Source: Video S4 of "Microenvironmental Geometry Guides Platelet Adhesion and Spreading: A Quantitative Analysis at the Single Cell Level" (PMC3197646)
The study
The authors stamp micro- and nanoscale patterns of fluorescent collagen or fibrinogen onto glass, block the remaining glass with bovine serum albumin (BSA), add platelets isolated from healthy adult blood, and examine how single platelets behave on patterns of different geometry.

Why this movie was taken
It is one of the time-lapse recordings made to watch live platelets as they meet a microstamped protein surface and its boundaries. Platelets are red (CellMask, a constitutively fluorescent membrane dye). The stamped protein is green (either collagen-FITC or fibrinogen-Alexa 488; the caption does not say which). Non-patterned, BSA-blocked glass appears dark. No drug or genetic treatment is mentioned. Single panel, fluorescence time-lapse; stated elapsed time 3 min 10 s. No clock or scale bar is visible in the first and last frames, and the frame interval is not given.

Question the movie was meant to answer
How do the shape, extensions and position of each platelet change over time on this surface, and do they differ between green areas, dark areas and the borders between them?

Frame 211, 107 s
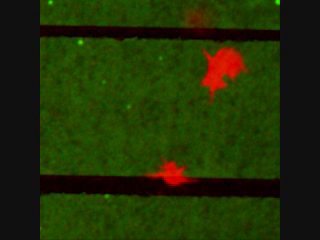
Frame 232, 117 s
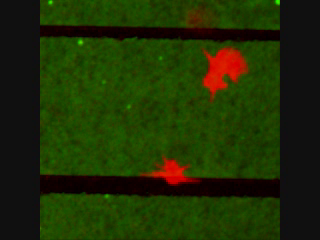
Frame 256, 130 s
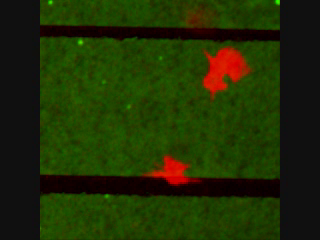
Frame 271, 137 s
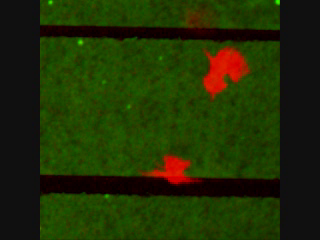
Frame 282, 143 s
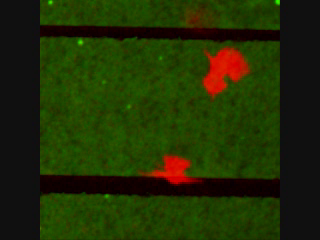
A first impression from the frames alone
A process over bare BSA becomes long-lived only after the ligand side starts to spread. Seen: before about 95 s, BSA processes swing, shorten or vanish within roughly 10-15 s. The one that appears at about 103-107 s keeps its direction to 190 s and thickens slightly at its base, without any sheet. Inference: a gripped ligand side may steady the whole cell, so BSA processes no longer swing passively. Alternatively the process may lie on the border itself and touch ligand, or find protein adsorbed on the BSA. Persistence here is not proof of adhesion to BSA.

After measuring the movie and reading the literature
Lasting platelet process hugs the protein border
In one platelet, the only thin process that lasted to the end of the movie on the blocked-glass side ran along the edge of the protein, too close to tell whether it touched the protein, and it appeared just after the cell began to spread.

A platelet sits on the border between a green protein band and a narrow BSA-blocked gap. The first reader saw processes over BSA swing and vanish until the protein side spread, after which one persisted.

Two limits come first. Contact with the protein was not imaged, and this is one cell with one onset and about 38 real exposures 5 s apart.

The late process is real. It appears at 100.5 s, two to three exposures after ligand-side area begins to rise, and is present in 18 of 18 later exposures. Its base thickens but no sheet forms.

The earlier behaviour is overstated but not reversed. At least three processes lasted about 25-30 s before spreading, twice the reader's figure: a right stub on the border, a lower-left process and a lower-right one. A right apex was there from 5.5 s, but it is partly cell body. No definite process before spreading reached the 85 s of the late one.

The late process is not out over bare BSA. Its ridge runs parallel to the green edge 2.0-3.6 px away, while the process is about 5 px wide and the red and green edges disagree by about 1 px. Green is clipped to zero over BSA, so touching the protein cannot be excluded. A left partner runs along the same edge just inside the protein. After spreading no detected process points deeper into the gap.

Border contact is my preferred explanation, about 55% likely. Against it, the earlier border stub lasted no longer than processes deep in the gap, and ended in a whole-cell rearrangement. Position alone therefore does not explain persistence, and steadying by the gripped side, about 25%, remains open; both may act.

The other movies give no support for a rule: 0 of 2 testable border cells repeat it. In Video S3 a BSA-reaching process swung for about 360 s before the sheet formed, which counts against both readings, and later ones varied and retracted. Video S2 ends with a rim along its border. Video S1 hides the stripe during the filopodial stages.

The paper already says that filopodia anchor to protein or retract, and that spreading stays within the border; it shows dense actin at the border. Other work describes unstable platelet filopodia becoming stable and matrix contact stabilising fibroblast filopodia. What remains is a single timed example. Interference reflection or TIRF on many border cells, with unclipped ligand signal, would decide.

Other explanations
1. Ligand-side grip steadies the whole cell (about 25%; compatible with the main reading). FOR: order in time; the abrupt loss of two processes at 60-65.5 s was a whole-cell rearrangement and none followed after onset; the centre moves from 3 px on the BSA side to 7 px on the ligand side. AGAINST: S3 BSA processes still vary and retract after the sheet forms, and one lasted about 360 s before it; one onset only.
2. Chance and censoring (about 10%): 1 late process against at least 3 earlier ones, in one cell.
3. Adhesion to BSA or to protein adsorbed or secreted on it (about 5%). FOR: clipped green would hide weak protein. AGAINST: no sheet, and no process persists deeper in the gap after onset.
4. Registration or blur, the process really being on the ligand (about 5%). FOR: 0.8-1.2 px red/green difference here. AGAINST: less than the 2.0-3.6 px offset; at the gap's other edge the difference is only +0.2 to -0.4 px, so this may be clipping and not a shift.

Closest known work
Nearest: PMC3197646 (source, opened). Same cells; filopodia anchor to protein or retract, spreading follows borders. Left as new: only that, in one cell, the one lasting BSA-side process ran along the border and began just after spreading onset.
PMC7281675 (passages opened): platelet filopodia go from unstable tapping to stable attachment, then lamellipodia; uniform ligand, no BSA border.
PMC4776100 (passages opened): filopodia reach along or over holes and lamellipodia there may retract; topographic, not chemical, borders.
PMC4167701 (passages opened): filopodia become more stable on matrix contact, and unattached ones bend, move along the edge and fuse; fibroblasts.

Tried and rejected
Repeated frames: confirmed, so lifetimes were counted per exposure. Drift: rejected, border stable to about 0.03 px. Border position alone as predictor of lifetime: not supported before onset. A background and sharpness change near 35.5 s may hide earlier thin processes, so early lifetimes are lower bounds. Misregistration: about 1 px at this edge, not enough alone. First edge fit used the wrong rows and failed. S3 automatic tip tracking was noisy because the border is ragged (scatter 2.7 px), so S3 rests on visual panels. The a check detector missed the faint lower-right process at 85.5 s, visible in a check, and fragmented the 0-30 s processes. A faint isolated red spot near the far border at frames 206-211 was not identified.

